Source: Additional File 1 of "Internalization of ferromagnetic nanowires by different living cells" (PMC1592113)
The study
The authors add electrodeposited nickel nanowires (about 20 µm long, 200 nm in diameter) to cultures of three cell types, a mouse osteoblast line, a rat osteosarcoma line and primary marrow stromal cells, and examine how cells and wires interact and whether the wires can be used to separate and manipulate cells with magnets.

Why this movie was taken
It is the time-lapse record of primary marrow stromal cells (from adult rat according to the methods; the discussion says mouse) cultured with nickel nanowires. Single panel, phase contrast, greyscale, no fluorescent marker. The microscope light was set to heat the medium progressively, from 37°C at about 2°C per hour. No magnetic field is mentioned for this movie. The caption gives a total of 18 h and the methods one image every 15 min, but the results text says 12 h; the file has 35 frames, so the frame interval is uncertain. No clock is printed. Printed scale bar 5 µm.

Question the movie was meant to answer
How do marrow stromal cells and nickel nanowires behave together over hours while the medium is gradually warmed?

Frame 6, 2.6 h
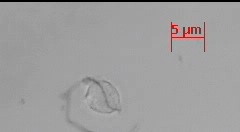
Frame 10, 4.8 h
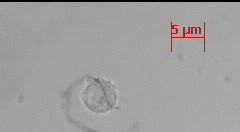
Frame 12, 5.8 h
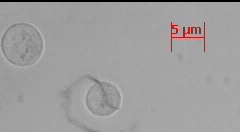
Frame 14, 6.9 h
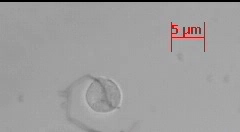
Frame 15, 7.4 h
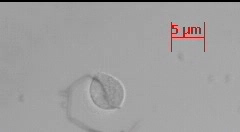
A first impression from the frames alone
The wire-entry site is a recurrent hot spot for margin disturbance. Seen: texture and thickening appear beside the upper kink at 2.1-3.2 h, small lobes or thickening by 4.8 h, a blurred bulge at 7.4 h, pale lobes at 13.8 h and large lobes flanking the wire at 16.9 h. Smooth phases separate most of these. The chain hardly moves, so the disturbances return to the same place on the wire even as the body shifts or possibly rotates. Inference: the wire-membrane contact line may set the site, through a local cortical gap, concentrated strain or dissolved nickel, without needing a marked patch of the cell itself. One cell and sparse sampling allow coincidence, and the 15.9 h (tip) and 16.4 h (loop side) lobes lie elsewhere.

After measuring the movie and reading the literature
Cell edge bulges beside a nickel wire, sometimes
A heated, dying marrow cell on a nickel wire bulged near the wire's entry point in some frames, but only 4 of 11 bulges lay close to it, and one cell cannot show that the wire chose the place.

The tests that would settle this claim, heated cells without wires and coated wires in many cells, are not in the material. The one that could be run, lobe angle against wire angle, did not support it over all lobes: in this single cell 4 of 11 lie within 40 degrees of the upper crossing (p=0.19).

A rounded marrow stromal cell sits on a bent chain of nickel wires while its medium is warmed until it dies. The first reader saw the margin disturbed repeatedly beside the upper crossing and proposed that the wire sets the place.

Part of the observation holds. Dark texture gathers at the kink in frames 5-7. With the wire itself excluded, the flank clockwise of the crossing stands out from the smooth frames in frame 10, frame 15 and above all frame 27, more than the rest of the margin does. These are three real local events in one cell.

Other measurements go against a fixed hot spot. The same score finds nothing in frames 5-9. Frame 31 bulges at the wire tip, frame 32 more elsewhere than at the upper crossing, and frame 33 almost equally in all sectors. By roughness, frame 10 is more disturbed elsewhere and frame 27 is rough at the tip too. Early texture coincides with a 6-pixel shift of the kink and a focus change. Significance appears only with selected frames or at one of five window widths for either crossing.

The paper's second movie does not repeat the pattern as a rule. In one cell 0 of 16 lobe sightings lie within 40 degrees of the visible wire; in the other 3 of 10 do, all one persistent beak. A bulge where a thread leaves a cell favours the claim. Sightings in successive frames are not independent, and that movie has a magnetic field and no heating.

The best account is ordinary ruffling and blebbing of a heated, rounded cell, perhaps with membrane wrapping along the wire early on, and an unproven bias before the death phase. A cortical gap, strain, nickel or local heat is untested.

The authors report heating, detachment and programmed death, and title the clip 'Cell-death induced by localized nanowire heat'. Neither text nor Figures 4-10 report where blebs form. The nearest paper opened models blebs over a locally weakened cortex in a round suspended cell. What would be new is a nanowire as a repeated site, and this one cell does not establish it.

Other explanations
1. Wire contact makes a weak cortex site (strain, gap, heat or nickel): about 15-20%. For: frames 10, 15, 27; S2 beak at a wire tip and bulge at a thread exit. Against: frames 31-33; S2 left cell 0 of 16 near its visible wire; S2 right cell frames 6-8 has 7 of 7 sightings 60 deg or more from its lower-right wire. A dark internal bar runs toward those tufts, so a second wire there is not excluded.
2. Membrane spreading along the wire during uptake explains frames 5-8 only: about 60% for that episode, compatible with the main explanation. For: the wire comes to lie across the body in frames 2-4 and texture follows at the kink. Against: defocused wire or debris looks similar.
3. Optical artefact (focus, wire superposition): may contribute to frames 5-10 (about 50%); does not explain frames 15, 27, 31-33.
4. A persistent weak patch of the cell rather than the wire: about 10%; no body landmark, so rotation cannot be measured and this cannot be separated.

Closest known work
Nearest opened: PMC5709380 (passages): bleb growth over a locally weakened cortex in a spherical suspended cell. Same: local weak site on a round cell. Left as new: a wire as the site, and repetition there; neither is established here.
PMC5532237 (opened, passages): cell geometry predicts bleb sites in Dictyostelium. Same question of site choice; different cell, no wire.
PMC6549298 (opened, passages): live macrophages with asbestos; over 96% alive at 24 h, contents leaked only when a fibre was pulled out. Same partial fibre uptake; no recurrent margin site in passages read.
PMC3724483 (opened, passages): silver nanowires protruding from macrophages with unclosed membrane; static, no repeated blebs in passages read.
PMC9037949 (not opened, abstract only): local cortex rupture suggested as bleb start.
Eight searches returned no report of repeated blebbing at a nanowire entry.

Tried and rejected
Drift by phase correlation and kink position: early shift, later stable. Two-sided annulus score: wire pixels leak in, so its small p values are not used. One-sided score with the wire side excluded: removes that leak and supports frames 10, 15, 27, but is blind to the counter-clockwise flank, where some frame 7 texture lies. Edge roughness: misses the pale lobes of frame 33, so its nulls do not count. Hand-read angles: single unblinded reader; S2 sightings in successive frames are not independent. S2 right-cell fit failed in frame 9, dropped. Wire-free cells pass in frames 12-13 and 21-22 of the main movie, too briefly for a rate.

